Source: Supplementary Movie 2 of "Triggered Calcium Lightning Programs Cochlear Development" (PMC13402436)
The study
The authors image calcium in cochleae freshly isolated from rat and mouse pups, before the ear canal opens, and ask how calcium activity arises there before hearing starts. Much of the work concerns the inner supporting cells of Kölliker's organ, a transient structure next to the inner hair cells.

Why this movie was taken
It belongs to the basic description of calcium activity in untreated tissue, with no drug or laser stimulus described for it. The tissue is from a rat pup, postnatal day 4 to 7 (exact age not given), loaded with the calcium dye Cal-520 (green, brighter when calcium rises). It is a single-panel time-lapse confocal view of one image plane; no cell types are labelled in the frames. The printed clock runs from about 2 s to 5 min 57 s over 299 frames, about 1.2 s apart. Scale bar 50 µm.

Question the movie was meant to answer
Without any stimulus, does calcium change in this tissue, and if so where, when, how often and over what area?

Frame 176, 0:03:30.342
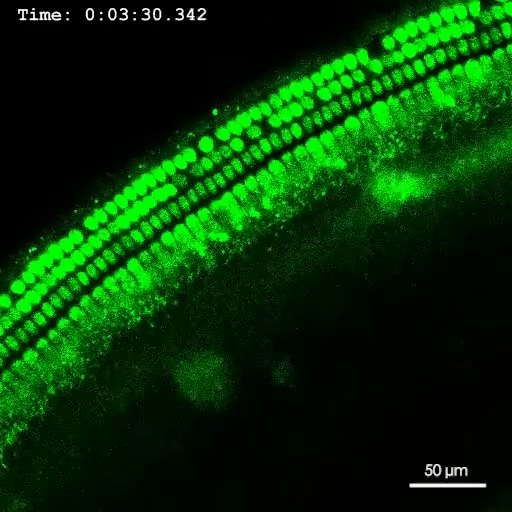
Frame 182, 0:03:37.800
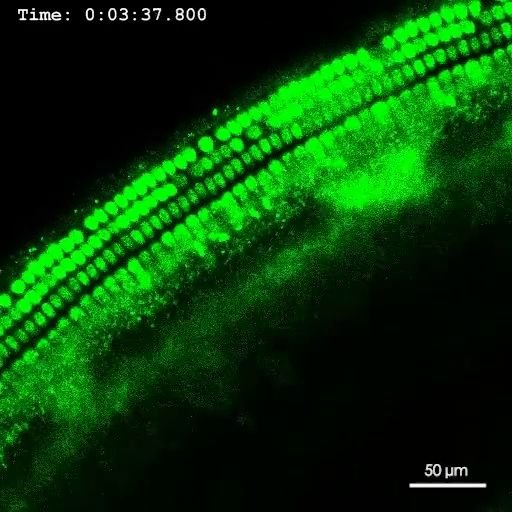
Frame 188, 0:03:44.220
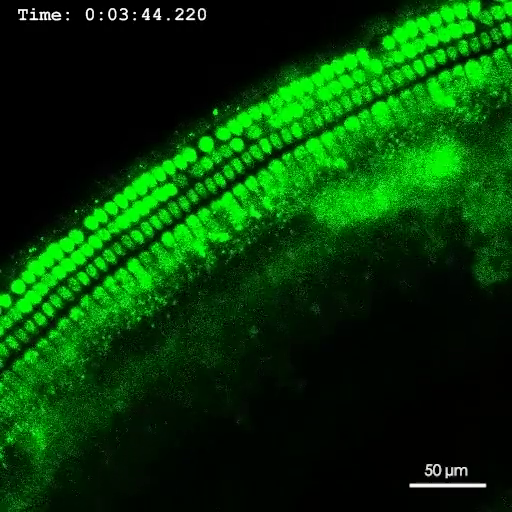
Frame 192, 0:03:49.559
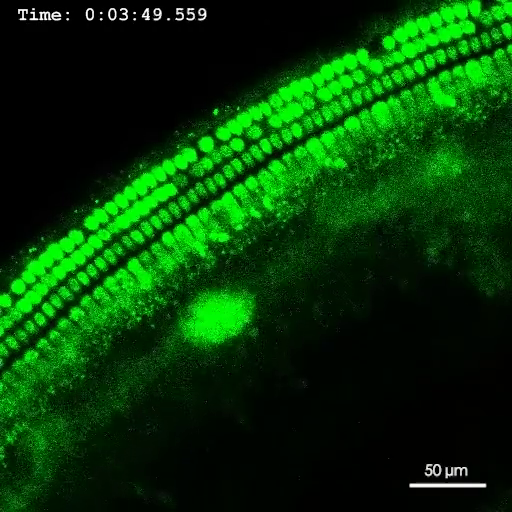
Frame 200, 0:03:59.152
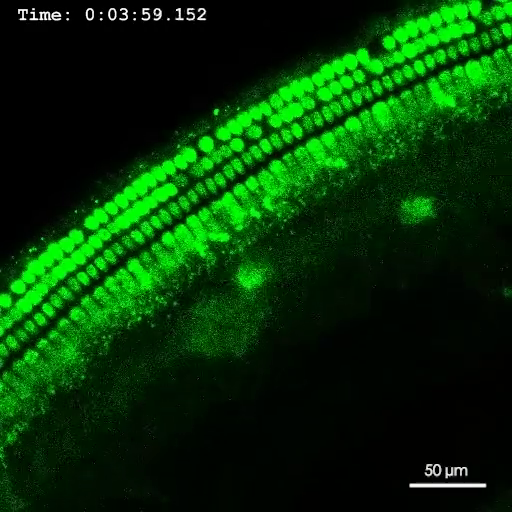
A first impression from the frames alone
One calcium wave appears first among the outer hair cells and then runs medially. Seen: at 212.5 s the rise covers about 16 µm among the innermost outer hair cells and pillar edge while the inner hair cell row and grainy band beside it are unchanged. The band joins about a second later, and the edge of Kölliker's organ two to three seconds later. The signal fills the gaps between outer hair cells, leaving the bodies as dark islands, so Deiters' and pillar cells are the likely carriers (inference). Published work cited in the notes gives the opposite order and holds that Deiters' cells do not start waves. Alternatives are a link below the focal plane from the older medial group, or damage during dissection. It happens once in this movie.

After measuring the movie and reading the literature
A calcium wave seen first among outer hair cells
In one event in one newborn rat cochlea, a calcium wave showed up in the imaged plane first between the outer hair cells and then spread inward to Kölliker's organ, the reverse of the usual direction, although a patch of Kölliker's organ on the same radial line had lit up about four seconds earlier and may have set it off.

Before hearing starts, calcium waves are thought to begin in Kölliker's organ and sometimes travel outward to the Deiters' cells around the outer hair cells. The first reader saw one wave in the reverse order. The pixels confirm that order, for one event in one imaged plane. What caused it is untested: there is no z-stack, cell marker, faster recording, blocker or second event.

What is seen. At frame 178 (212.5 s) the spaces around one or two inner-row outer hair cells brighten as a ring about 25 by 19 µm. From the medial side of the pillar line to the middle of the grainy band nothing has changed. Most of the inner-hair-cell region and inner grainy band follow one frame later, the outer band two, and Kölliker's edge jumps again at two to three. The spread is concentric, 9.3 µm/s along the rows and about 24 µm/s medially. Drift, focus and duplicated frames do not explain it.

What is inferred. The honeycomb pattern points to Deiters' and outer pillar cells, but measurable hair cell bodies also rise at frame 178, so a hair cell start is not excluded.

What speaks against an independent outer start. A Kölliker hotspot with a long stripe began four frames earlier, and its first centroid has the same position along the row as the outer focus (2.5 and 2.7 µm in a 403 µm strip). In the paper's laser movie, hair-cell-row rises in 3 of 3 panels inspected followed Kölliker's organ. None of 7 other panels shows an outer-first wave. Against a simple link, the corridor from pillars to inner band is flat through frame 177, though its medial end was already raised; the old group was fading; and 20 of 21 Kölliker groups gave no comparable outer response. I favour an outer focus set off by that hotspot, out of plane or by a diffusing signal (about 55%). An independent start stands at 25%, injury at 15%; no cell was lost.

The source text cites this movie for waves that spread from Kölliker's organ even to Deiters' cells, so it reports the cells but not, in passages read, this order. Its figure images could not be opened, so Fig. 1B remains unchecked. The nearest paper opened shows inner-to-outer spread with a 1.67 s delay and says waves around outer hair cells are thought not to be spontaneous; damage waves there are known. What is left as new is one unstimulated event with reversed in-plane order. Volumetric imaging of many cochleae would decide it.

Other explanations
1. One continuous wave under the plane, from the Kölliker group via bases, pillar feet or fibres, surfacing at the OHCs. For: alignment, lag, usual order in 3 of 3 S3 panels. Against: cells round the IHCs, known to span the epithelium, stay flat in 174-178 and then light lateral-to-medial. About 35%, the commonest form of the triggered reading (55% in all). One plane cannot exclude it.
2. Independent start in the outer region. For: no in-plane bridge, older group fading. Against: alignment; 1 event only; 0 of 7 other panels; published view that such waves are not spontaneous. About 25%.
3. Injury, dissection stress or photodamage. For: damage waves near OHCs are known, slowing from about 12 to 3 µm/s in Deiters' cells, near the 9.3 µm/s here. For, weakly: gaps at the focus stay raised (91 before, 115-119 later) and bodies dim (209 to 192), but far bodies also dim (208 to 200) and far gaps rise (94 to 108). Against: no cell lost or changed in shape. About 15%.
4. Focus shift, drift, blur or playback. Against: checks. Under 3%.
5. An OHC, not a supporting cell, started it. For: measurable bodies rise at frame 178 too, about 4 SD; many bodies are near saturation. Against: the gap rise is several times larger and could spill into bodies. About 10%, overlapping with 1-3.

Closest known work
Nearest: PMC6484507 (opened, passages): mouse, waves from the greater epithelial ridge reach Deiters' cells with a delay of 1.67 +/- 0.55 s; waves around OHCs can be evoked by ATP but 'are thought not to occur spontaneously'. Same cells. What is left as new: an unstimulated event whose in-plane order is reversed, seen once. 
PMC10899329 (opened): review; OHC ablation and damage waves, Deiters' waves 12 to 3 µm/s. Similar region and speed; evoked. 
PMC8455828 (opened): neonatal mouse; small OHC-area signals, probably Deiters' or border cells, coincide with inner border cell transients; Hensen's cells show uncoordinated spontaneous activity. No wave running medially in passages read. 
PMC3408374 (opened): review; ATP-dependent waves and oscillations in the lesser epithelial ridge. 
PMC11695946 (opened), PMC7015667, PMC8871368: no outer-first wave in passages read. 
Not opened, known only through citations: Tritsch 2007, Anselmi 2008, Lahne & Gale 2010.

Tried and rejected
- Drift, defocus, duplicate frames: rejected.
- In-plane bridge before frame 178: none from the pillars to 54 px; the 54-62 px zone was already raised by the hotspot, so it cannot be tested there.
- A repeat in the OHC rows: none in this movie. Late OHC rises of 8-15 grey levels coincide with step-like baseline changes and were not counted as waves.
- A repeat elsewhere: 0 of 7 panels; strongest S3 cases are medial first.
- Lateral-first order as a rule for grainy-band events: not supported; in most other events onsets differ by under one frame and in mixed order.
- That the outer wave launched the second stripe at 181-182: undecided, because the left focus of frame 179 is an equally good trigger.
- OHC-body-first start: not separable at this frame rate; bodies and gaps rise in the same frame.
- Cell loss at the focus: none seen.
- Changed from my first draft: the corridor claim is narrowed, two slow IHC bins and the OHC-body rise are reported, and the independent-start probability is lowered.

